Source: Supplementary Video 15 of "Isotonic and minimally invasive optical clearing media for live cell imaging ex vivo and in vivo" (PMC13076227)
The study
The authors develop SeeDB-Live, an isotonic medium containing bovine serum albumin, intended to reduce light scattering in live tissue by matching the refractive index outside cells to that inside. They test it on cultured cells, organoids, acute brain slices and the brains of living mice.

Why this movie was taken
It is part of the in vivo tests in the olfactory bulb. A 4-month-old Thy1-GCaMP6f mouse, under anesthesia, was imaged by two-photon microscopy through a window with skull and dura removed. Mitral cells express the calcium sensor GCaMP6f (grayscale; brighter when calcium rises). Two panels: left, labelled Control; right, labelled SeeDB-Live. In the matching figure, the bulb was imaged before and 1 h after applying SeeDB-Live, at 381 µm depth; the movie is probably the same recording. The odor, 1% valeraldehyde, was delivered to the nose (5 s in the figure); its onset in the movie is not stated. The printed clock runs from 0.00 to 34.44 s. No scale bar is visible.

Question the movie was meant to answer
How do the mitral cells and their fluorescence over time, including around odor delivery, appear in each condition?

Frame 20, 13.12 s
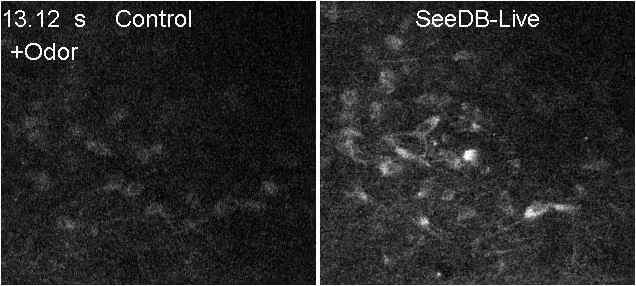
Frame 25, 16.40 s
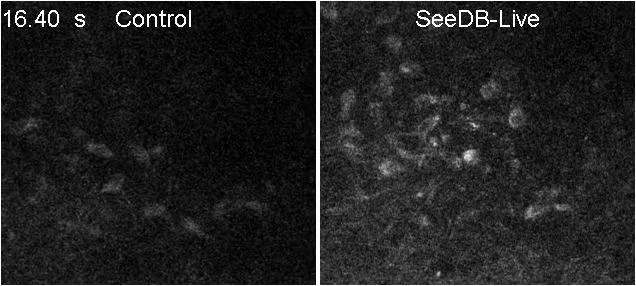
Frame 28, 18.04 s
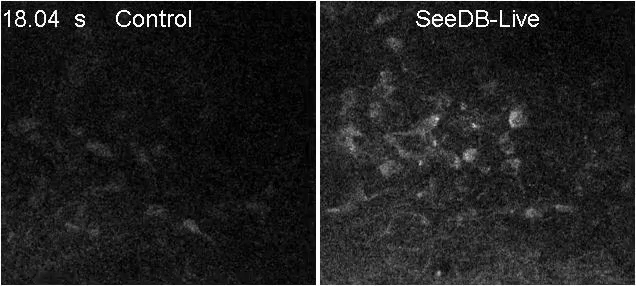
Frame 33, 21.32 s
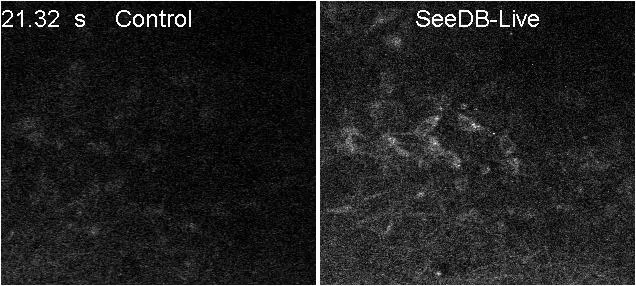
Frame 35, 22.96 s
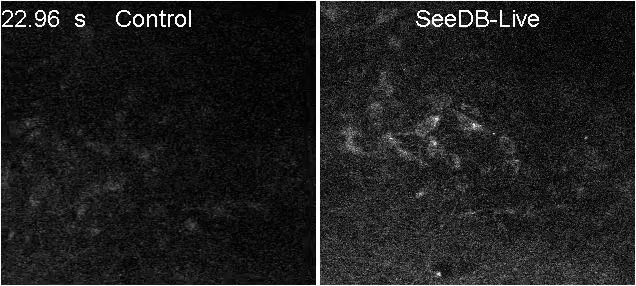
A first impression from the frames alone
A mitral cell that lights up only after the odor label ends, with a partial depth control in the same movie. Seen: this soma is dark before and during the odor, appears at 16.40 s, peaks at 18.04 s while the odor-driven cells fade, is weaker at 19.68 s and gone by 21.32 s. Its upper neighbor, first seen with it at 16.40 s, returns as a ring at 32.80 s and again at 34.44 s, but this soma does not. If the neighbor's return marks a similar depth, focus alone is a poorer explanation. Known: mitral cells can respond to odor offset or rebound from inhibition. Inference: an off-response or release from granule-cell inhibition. One trial and local tilt of the tissue leave this open.

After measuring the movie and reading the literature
One cell lights up late, in both trials
One smell-processing neuron in a mouse's olfactory bulb lights up as an odor ends and just after; it did so in both recordings in the movie, and the paper already plots what appears to be the same neuron as cell 1 of Fig. 5h.

Mitral cells carry the olfactory bulb's output, and some are known to fire when an odor stops. The first reader suspected one such cell in the cleared bulb, from one trial.

Tests that would settle it are missing and cannot be run on this file: blank trials, different odor durations, a z-stack or static marker, and blocking inhibition. So cause and mechanism stay untested. What follows concerns one cell in two recordings.

The cell is real. It sits at background through 13.12 s, begins to rise at 14.76 s with the odor label still on, peaks at 18.04 s about 17 SD above empty tissue, and is near noise by 21.32 s. A strongly odor-driven cell peaked at 11.48 s and was fading.

The first reader missed a second trial. In the dim Control panel, recorded before clearing, the same place lights up at 19.68 s. After registering the panels, the strongest event of the late window falls within 1-2 pixels in both; in four other windows no strong event matches across panels. Chance firing would have to pick the same cell late, twice. That is unlikely, but two trials are few, and the other late cells do not repeat.

Timing is coarse. Both panels first brighten in the 9.84 s image; the cell peaks 8.2 s later in one and 9.8 s in the other. Using the brightest bulb-wide image gives 8.2 s in both, but the bulb-wide traces fit slightly better without any shift. An offset response and a slow onset response cannot be separated.

Focus is less likely but not excluded. Texture changed after the odor and did not return, and it also changed near the target while the cell faded. Against this, local texture held between 18.04 and 19.68 s, when the cell more than halved. The returning neighbor is a weak depth control because it may itself be active. Release from inhibition is inference only: the cell is too dim at rest to show it.

The paper already plots this. Cell 1 in Fig. 5g lies at the same place, and its Fig. 5h trace peaks after the odor bar in both conditions. It is called 'Excitatory', and responses are averaged over 10 s from onset, so its lateness goes unremarked. Mitral off-responses have been reported with two-photon imaging, and separate onset and offset populations in Thy1-GCaMP6f mice with 5 s odors.

Verdict: sound observation, 1 cell in 2 of 2 recordings; probably a late odor response, offset-locked at about 55%. Already in the source figure; nothing new in biology.

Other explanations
1. Slow onset-locked response: about 25%. FOR: starts under the label. AGAINST: nothing decisive; one odor duration in both trials.
2. Spontaneous transient twice by chance: about 10%. FOR: spontaneous transients are common in slices, and strong non-odor events occur here, up to 30.4 at 8.20 s; n is 2. AGAINST: the target is the largest late event in both panels at the same place and flat for the last 13 s of each.
3. Focus or tissue movement: about 10%. FOR: image texture does not return after odor (pairwise correlation 0.82 before, 0.80 late, 0.75 between). Around the target, texture at 16.40 s correlates 0.50 with 21.32 s, so it changes while the cell fades, though fading odor responses also contribute. A small bright dot nearby jumps at 21.32-22.96 s (about 210 from 47-135; single-pixel maximum, noisy). The returning neighbor may itself be active, so it is a weak depth marker. AGAINST: from 18.04 to 19.68 s, when the target more than halves, local texture correlates 0.74, close to the 0.69-0.76 among later images; xy shift at most 0.2 px, blind to depth; same cell in Control, though odor-locked movement could also repeat.
4. Noise, display or splicing: under 1%.

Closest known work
Nearest: PMC4219419 (opened by passage): in vivo two-photon imaging; mitral cells 'occasionally showed off-responses', citing Davison and Katz 2007 and Kato 2012 (those two not opened). Same cell type and method; different odors and mice.
PMC13066794 (opened by passages): Thy1-GCaMP6f, 5 s odors, distinct onset and offset populations; suggests release from inhibition. Differs: awake, glomerular dendrites, ten-trial blocks.
PMC3578271 (opened by passages): off-responses separated from delayed onset by varying odor duration. Differs: juxtaglomerular cells.
PMC13076227 (source, opened): plots the cell, does not call it late or off.
PMC5719977, PMC8059884, PMC10157098 searched by passage: nothing closer.
Left as new: nothing biological; only the explicit note that this cell is late in both conditions, which Fig. 5h already shows.

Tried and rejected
Withdrawn from the first version: (a) post-odor texture 'stable at 0.92-0.93': circular, since those images built the reference; replaced by pairwise correlations, which are less favorable. (b) An exact 8.2 s delay as proof of a locked response: lag 0 fits the bulb-wide traces slightly better. (c) 'Exactly the same pixel': now 1-2 px. (d) The 782-spot scan (0.5%, 4 spots, at or above the target) is not an independent null.
Also rejected: the upper neighbor as a repeating late cell; reading inhibition from the target's own trace; saturation (none) and sideways drift (at most 0.2 px). The first registration script failed on array size and was rerun.

